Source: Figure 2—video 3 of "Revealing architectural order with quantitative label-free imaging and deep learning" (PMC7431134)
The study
The authors develop QLIPP, a transmitted-light method that reconstructs phase (optical path length, reporting density) and retardance (reporting anisotropy, i.e. molecular alignment) from Z-stacks taken under five polarization states, and use it on unlabelled live cells and on tissue sections.

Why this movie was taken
It is part of the demonstration of the method on living cells. It is a 3D rendering of a time-lapse of live human osteosarcoma U2OS cells, in a field that includes a dividing cell. There is no fluorescent label or drug treatment. Colours are pseudo-colours for physical properties, not molecular markers: phase from low to high is magenta, cyan, green; retardance is yellow. Single panel, black background. Imaged with a 63x 1.47 NA oil objective and 0.9 NA condenser, 50 ms exposure per polarization channel. Time interval and scale are not stated, and no clock or scale bar is visible in the two frames seen. The viewing angle may change during the rendering, and many file frames are repeats.

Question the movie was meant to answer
What can be distinguished inside live cells from density and anisotropy alone, and how does it change over time?

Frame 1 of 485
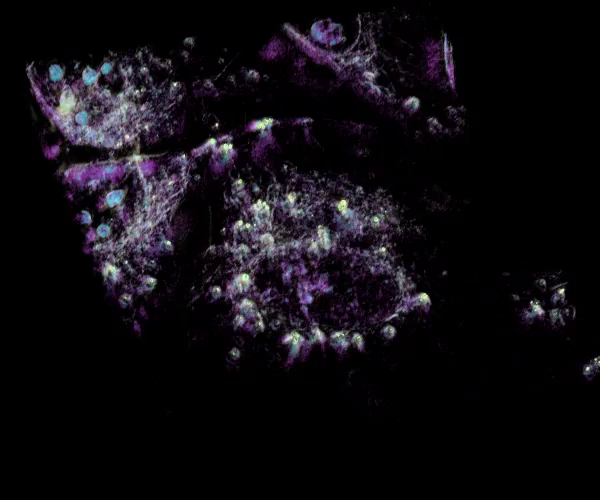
These U2OS cells are spread, adherent osteosarcoma cells, seen only through their own dry mass and molecular alignment. Phase rises where protein, nucleic acid or lipid is concentrated; retardance rises where molecules are ordered, as in membranes, filament bundles and lipid-droplet surfaces. Neither identifies a molecule, so organelles must be recognised by form and place. The test is whether this suffices to follow division, when a cell dismantles its nucleolus and nuclear envelope, condenses its chromosomes and builds a birefringent microtubule spindle.

Several neighbours look to be in interphase: their smooth, rounded dense bodies, a few together in each cell on the left and a large one in the upper cell, are probably nucleoli, where ribosomes are assembled. The central cell holds instead one large, lobed dense clump inside its oval nucleus, most likely a nucleolus of irregular shape, since it is a single connected body rather than many separate threads. The nucleus still excludes organelles, so its envelope is probably intact, and no spindle or chromosome plate is present. The cell is therefore in interphase or early prophase; one frame cannot say which. A thready cytoplasmic meshwork, probably largely mitochondria with some cytoskeleton, surrounds the nucleus, studded with compact, dense, anisotropic granules, most likely lipid droplets. Where cells meet, the ordered signal along their edges fits membrane and cortical actin.

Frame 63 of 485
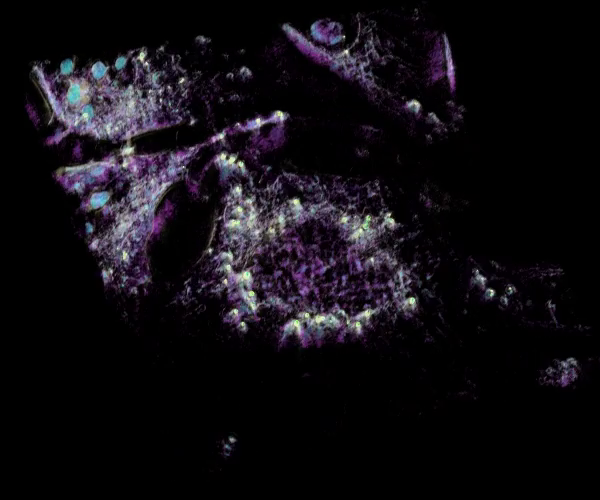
The central cell is in prophase, condensing its chromatin inside a nucleus that is probably still closed. Over about five minutes the nuclear region fills with coarse, dense mottling, the likely condensing chromosomes, until it crowds and partly hides the lobed nucleolus. The nucleolus fades here but has not gone: a single-plane phase recording of the same cell still shows it whole at this time. Neighbouring cells keep smooth nucleoli. Organelles and probable lipid droplets still ring the nucleus without entering it, which fits an intact envelope.

Diffuse ordered signal becomes clear on opposite shoulders of the nucleus by about midway, then weakens in this view. In the same recording the aligned molecules there fan out from two points, so these are probably microtubule asters around separated centrosomes. In other flattened human cells, microtubules build up at the centrosomes during prophase while the peripheral interphase array is taken apart (PMC5778756).

The gap to the left-hand neighbour widens, which could reflect early mitotic retraction or the neighbour moving away.

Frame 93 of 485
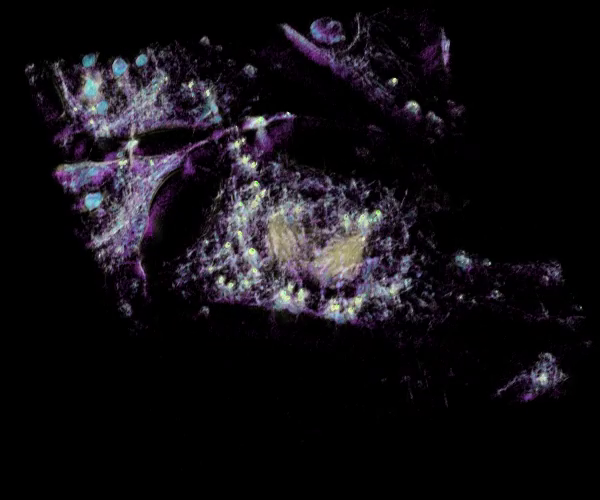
The central cell has passed into prometaphase: its nucleus opens, its nucleolus disperses and a bipolar spindle assembles in the space. Early in this interval organelles begin to invade the nuclear region, and the lobed nucleolus, still whole in a single-plane recording just before, breaks up and is gone within the next minute or so, leaving separate dense bars that are probably condensed chromosomes. The envelope has therefore probably broken down. The step is more abrupt on screen than in the cell: between frames 68 and 69 the interphase neighbours also change about as much as they normally do in a minute, so some time was probably not recorded there.

Ordered streaks appear on opposite sides of the former nucleus, become two facing wedges, then strengthen more gradually. Retardance needs many parallel filaments, so these are almost certainly half-spindles growing from the two centrosomal asters, now about 19 µm apart, with microtubules being added and bundled, probably including kinetochore fibres. The chromosomes are still scattered between the poles, with no metaphase plate, and nothing shows them separating.

Neighbouring cells keep their nucleoli and build no such arrays, so this order is specific to the dividing cell.

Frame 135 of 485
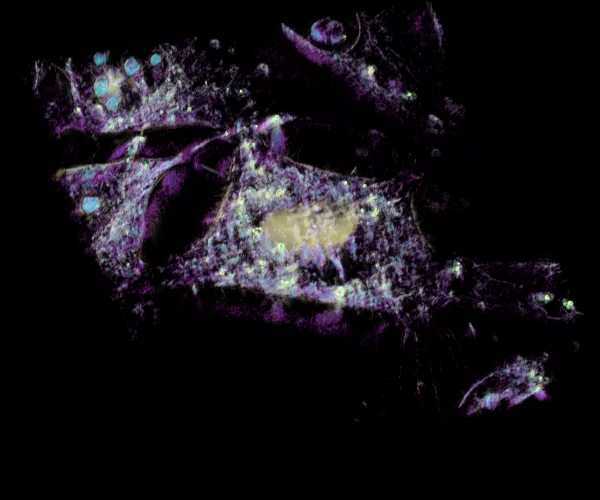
The dividing cell has joined its two half-spindles into one bipolar spindle and is probably in late prometaphase or near metaphase. The weakly ordered gap fills quickly and then changes little, while the outer ends stay about equally far apart. The half-spindles therefore did not simply slide together; aligned microtubules probably came to span the middle as kinetochore fibres and overlapping polar fibres formed.

Dense, weakly ordered streaks remain across the equator, and finger-like dense projections emerge from one side of it, the longest clearest at the end. These are probably chromosomes with arms trailing outside the spindle, though mitochondria pressed against it could look similar. I see no clean plate and no separation into two sets.

Probable lipid droplets and thready organelles stay largely outside the spindle. Ordered fibres sharpen along the cell's flank facing the left-hand neighbour, and its upper margin straightens, which may reflect actin under tension during modest mitotic retraction.

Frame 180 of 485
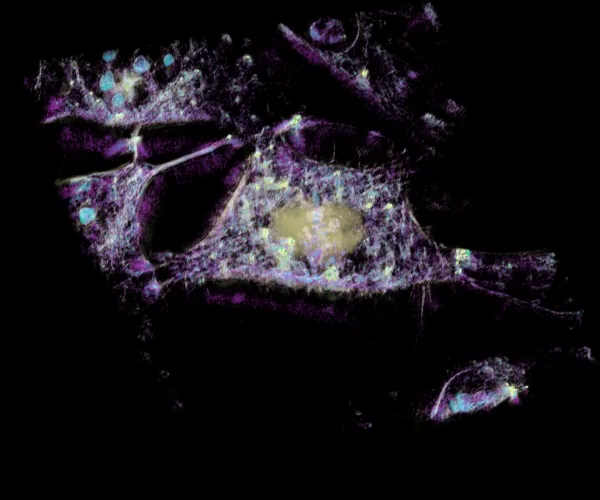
The dividing cell is holding its spindle at steady length while its chromosomes gather at the equator, probably reaching metaphase by the end. The longest finger-like projection is lost early, other dense arms persist beside the spindle, and finally the dense material forms a clearer, still ragged band across the spindle axis, reaching past it on both sides. That strengthens the chromosome reading over mitochondria. Kinetochore fibres and chromosome-bound motors probably drive this alignment; I see no sister separation.

One half-spindle is lopsided for most of the interval, with a weakly ordered notch near its outer end, then becomes rounded and symmetrical late. Its microtubules may have been rearranged or refilled the notch, though a tilt of the spindle would look similar. Constant pole-to-pole length suggests balanced microtubule growth, loss and motor forces.

The cell's margins draw in modestly, leaving fine threads along its lower edge, probably retraction fibres that keep it anchored. It remains far from fully rounded.

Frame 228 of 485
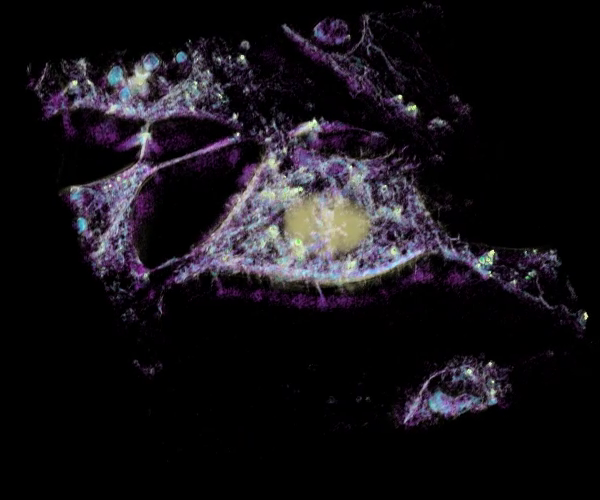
The dividing cell is in metaphase, compacting its spindle while its chromosomes stay between the poles. The spindle shortens slightly, from about 18 to 17 µm, and broadens, and its internal weakly ordered gaps fill in early, leaving a smoother ellipse. A neighbour stays in place up to frame 222, so this is a real change: microtubules probably became more evenly packed around a fuller set of kinetochore fibres. From frame 222 the same moment is held while the view begins to turn, so nothing after that is a change in the cell.

The chromosomes form an equatorial band throughout. It looks more irregular later in this depth view, where they overlap, but a single-plane recording still shows one band across the spindle. Arms project less beyond the spindle, so most trailing arms have probably been drawn in. I see no two sets moving apart. In other cells, the spindle checkpoint delays anaphase until kinetochores attach, which may explain this wait.

The cell's lower margin gradually gains a dense, ordered rim and a smoother outward curve, consistent with cortical actin under tension and a thickening edge. Its right-hand extension narrows toward a cord still carrying probable lipid droplets, suggesting slow retraction without loss of anchorage.

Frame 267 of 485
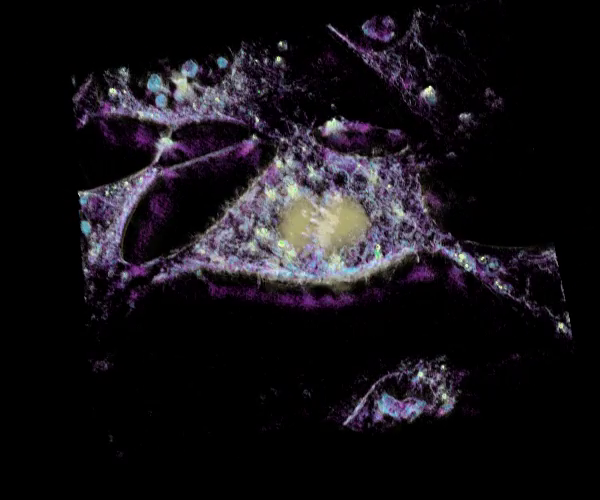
The dividing cell is paused by the recording rather than by its biology: from frame 222 to 266 one moment of metaphase is held while the view turns around it, and only frame 267 moves on, by about 15 seconds. The spindle, granules and cell margins shift together as one rigid scene, at a steady pace, so no process can be read from their motion.

The new angle does show the metaphase architecture better. The dense material between the two strongly ordered half-spindles separates into short, roughly parallel bars lying along the spindle axis, probably individual chromosomes or their arms, seen partly from the side of the plate. They were already in this arrangement; they have not just become aligned. A few pieces seem to lie toward one pole, so alignment may be incomplete, but overlap in depth could also place them there. The two-lobed look of the spindle and the stronger concavity of the flank facing the left-hand neighbour likewise come with the turn. Fine threads along that flank are probably retraction fibres holding the cell to its substrate.

At frame 267 the plate still lies across the spindle and the sisters have not separated.

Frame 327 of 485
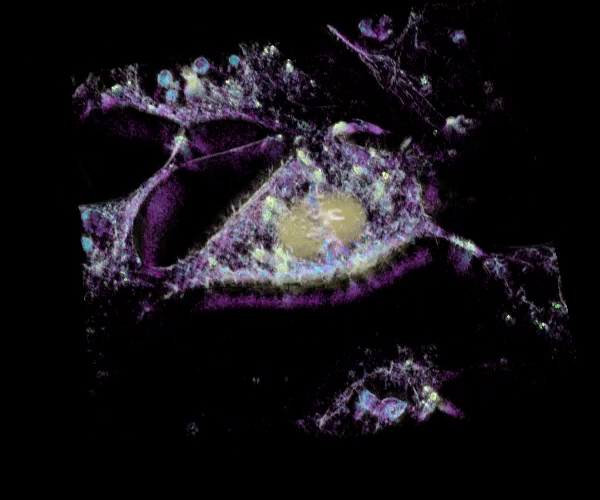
The dividing cell is still in metaphase and turns its spindle within the cytoplasm. Over roughly the first half of the interval, about two and a half minutes, the pole-to-pole axis swings by about 30 degrees toward the cell's long axis, then holds, still about 20 degrees off the straight flank that faces the left-hand neighbour. The view is steady here and the upper-right neighbour barely moves, so the rotation is real. Spindle length stays near 17 µm, so the spindle pivots without stretching. In other cells, cortical dynein pulling on astral microtubules orients the spindle this way; nothing here shows the motor.

The dense bars lie along the spindle axis and become fewer and more distinct, and denser material extends past both sides of the equator. These are probably chromosome arms in a plate seen obliquely, although organelles may contribute outside the spindle. Two sets have not separated.

The flank facing the left-hand neighbour is a sharp, straight, ordered edge fringed with fine threads. The lower rim thickens, and the right-hand extension condenses into a cord. Contractile actin is probably tightening the cortex while retraction fibres hold. Probable lipid droplets also gather into larger clusters beside the spindle.

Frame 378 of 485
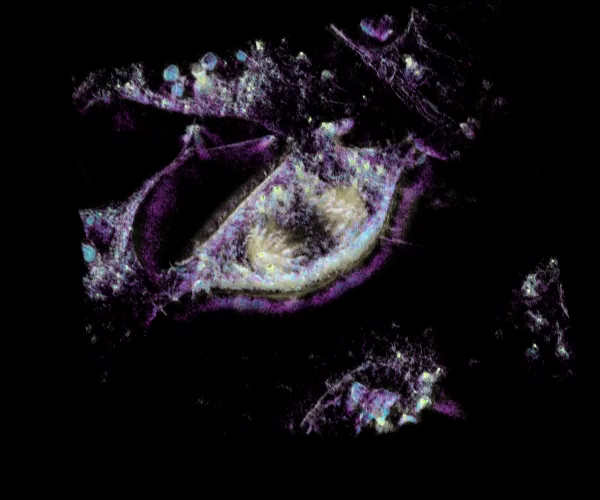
The dividing cell has entered anaphase and is pulling its sister chromosomes apart. The metaphase arrangement holds for roughly half the interval. Then, around frames 357 to 360, the dense bars spread along the spindle, and by 363 they have split into two facing sets, their ends trailing toward the widening gap. This confirms that at least many of the bars were chromosomes. In other cells, separase cuts cohesin once the spindle checkpoint is satisfied.

The strongly ordered half-spindles shrink toward the poles as chromosomes approach them, consistent with shortening kinetochore fibres (anaphase A). The poles themselves move apart, from about 18 to 24 µm in under two minutes, so the spindle also elongates (anaphase B). The gap is poor in density and organelles and less ordered than the half-spindles, but it is not empty: in a single-plane recording of the same cell, weak order still runs pole to pole across it, probably interpolar microtubules of the early midzone.

Just before the sets separate, between frames 354 and 360, the right-hand cord thins to a thread and breaks, and the material beyond it draws away, suggesting it was under tension. The freed flank becomes a smooth, thick, ordered rim, probably contractile cortex, leaving only fine threads. No cleavage furrow is visible.

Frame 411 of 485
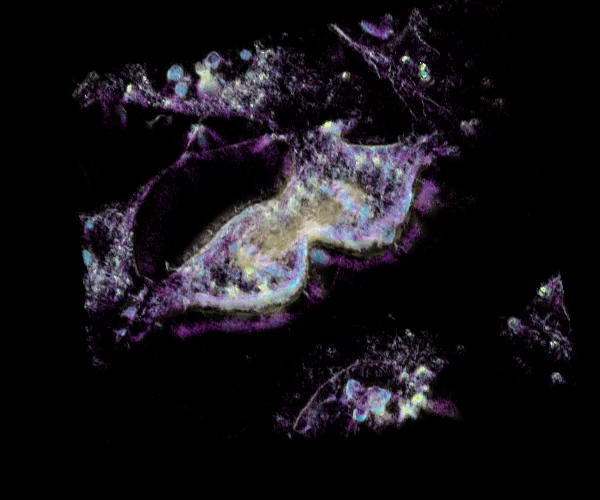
The dividing cell has moved into late anaphase or early telophase and is pinching itself in two. The smooth, freed rim dents first, midway between the chromosome sets, and deepens steadily into a sharp cleft; the flank facing the left-hand neighbour bends inward only later. In other cells, central-spindle and astral signals activate RhoA at the equatorial cortex, and an actin-myosin II ring contracts. The lag may reflect stronger anchorage on the neighbour-facing flank.

As the furrow starts, ordered material fills the formerly weakly ordered gap, then narrows and aligns through the closing waist. This is almost certainly the central spindle, its antiparallel microtubules bundled and then squeezed together by the furrow. Meanwhile the polar half-spindles fade, and the separated chromosomes compact into dense bands at either end of the central spindle.

Probable lipid droplets and thready organelles occupy both future daughters. The waist remains open and broad, and I see no re-formed nuclei or abscission.

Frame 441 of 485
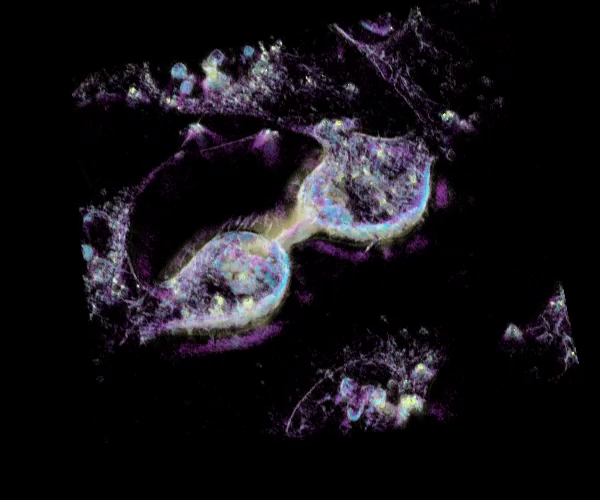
The dividing cell has nearly completed furrow ingression and is now two daughters joined by a narrow intercellular bridge, which places it in telophase. The waist closes fastest over the first half of the interval, now with the neighbour-facing flank bending sharply inward too; afterwards the bridge mainly thins and lengthens as the daughters round up and draw apart. The contractile ring has probably squeezed the central spindle into the bridge, which stays strongly ordered, while the ordered fans entering each daughter shrink, probably as microtubules outside the tight bundle are lost or drawn in.

In the lower-left daughter, separate dense bars merge into one mottled mass, and the sister's chromosome band shortens toward the bridge. In a single-plane recording of the same cell each mass is a compact, continuous bar, so the chromosomes have probably clustered into one body per daughter, the start of a new nucleus. I cannot resolve a nuclear envelope or new nucleoli.

Fine threads still fringe the neighbour-facing flank and the bridge, probably retraction fibres left as the margin withdraws. The bridge remains continuous, so abscission has not occurred.

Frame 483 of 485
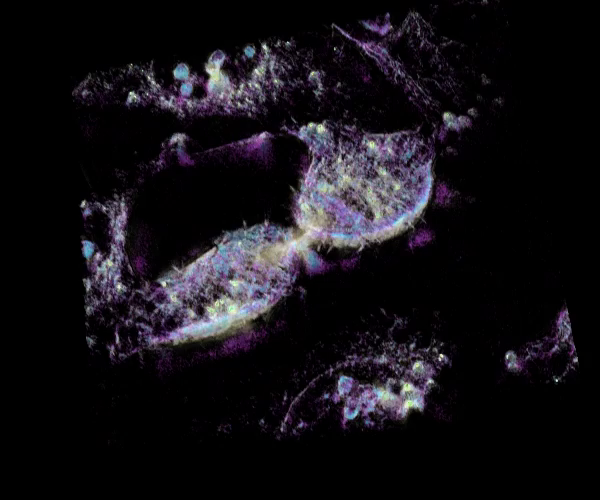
The two daughters are in telophase and are beginning to respread while still joined by a short, ordered bridge. The gap between their cell bodies closes steadily, reversing the earlier drawing apart. The lower-left daughter changes most: its thick, dense rim facing the bridge thins late and gives way to a flatter, ragged margin, while small protrusions and a thin patch of material appear beside the bridge. Cortical myosin tension is probably relaxing as Rac-driven actin growth and new adhesions take over, as in other cells leaving mitosis.

The ordered fan leading into the lower-left daughter becomes clearer, probably microtubules flanking the bridge. I cannot resolve a midbody, and the bridge stays continuous, so abscission is not seen.

The chromosomes stay packed. In the upper daughter the clumpy band becomes a smoother bar midway; the sister's mass fades into mottling in this depth view, but a single-plane recording of the same cell still shows a sharply outlined, compact bar in both daughters to the end. The fading therefore comes mostly from overlying material and flattening, and decondensation has at most begun, about ten minutes after the sisters separated. New nucleoli are not recognisable.

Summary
One U2OS cell completes mitosis and most of cytokinesis in about 37 minutes among interphase neighbours; the same field's clock gives 15 seconds per three frames, apart from a probable lost minute at frames 68–69 and one held moment (222–266). Chromatin condenses by frame 63 (5 min), with the nucleolus still present. Between 68 and 93 the nucleolus disperses, the envelope probably opens, and two ordered half-spindles grow from separated asters; by 135 (11 min) they form one bipolar spindle. By 180 (15 min) chromosomes form a plate. The spindle shortens only from about 19 to 17 µm, probably through balanced microtubule and motor forces, and turns about 30 degrees between 267 and 300 (19–21.5 min). In other cells, the spindle checkpoint provides this wait. At about 360 (26.5 min) dense bars split into two sets, and the poles move from 18 to 24 µm apart by 378. By 411 (31 min) a furrow, presumably actomyosin-driven, deepens around an ordered central spindle; by 441 (33 min) only a narrow bridge joins the daughters. By 483 they are respreading, especially the lower-left one, with chromosomes still compact. Abscission and new nucleoli are not seen.

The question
Partly answered; clearly for the spindle. Anisotropy separates aligned microtubules from less ordered surroundings, following asters (63), half-spindles (93), spindle (135–327), shrinking half-spindles (378), central spindle (411) and bridge (441–483). Density shows nucleoli, including the dividing cell's until it disperses, and the chromosomes, whose identity is secured by their separation. Granules high in both signals are probably lipid droplets, and thready material is probably mitochondria, but nothing here confirms either. Envelope breakdown is inferred from organelles entering the nuclear space; its reformation, kinetochores and a midbody remain unresolved. The depth rendering misleads in places: the chromosomes' apparent alignment at 228–267 is the view turning, and their fading at the end is largely overlap.

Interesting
1. The spindle turns about 30 degrees in metaphase, to within about 20 degrees of the straight, thread-fringed flank, and closer in anaphase. The turn is certain, its cause a guess. Retraction fibres may guide cortical dynein, but in flat HeLa cells with monopolar spindles, movement was not influenced by them, and cell shape with chromosome-inhibited LGN sufficed to explain alignment (PMC7521479). Test: cut the fibres by laser, use micropatterned adhesion, or deplete LGN or NuMA.

2. The furrow enters first from the freed, thick-rimmed flank and later from the neighbour-facing one (387–441). Anchorage or uneven cortical myosin may delay one side; in HeLa cells, stronger adhesion reduces ingression from the attached side (PMC4949487), though that was bottom against top. The order is clear, but refractive-index steps at a thick edge could add to rim order. Test: image myosin II and active RhoA, and ablate the anchored flank's fibres.

3. The right-hand cord thins and breaks at 354–360, within about half a minute of the sisters separating, perhaps because cortical tension rises or adhesions weaken. Coincidence is possible from one cell, so confidence is low. Test: time cord loss against cyclin B degradation in many cells, with paxillin imaging and traction-force microscopy.

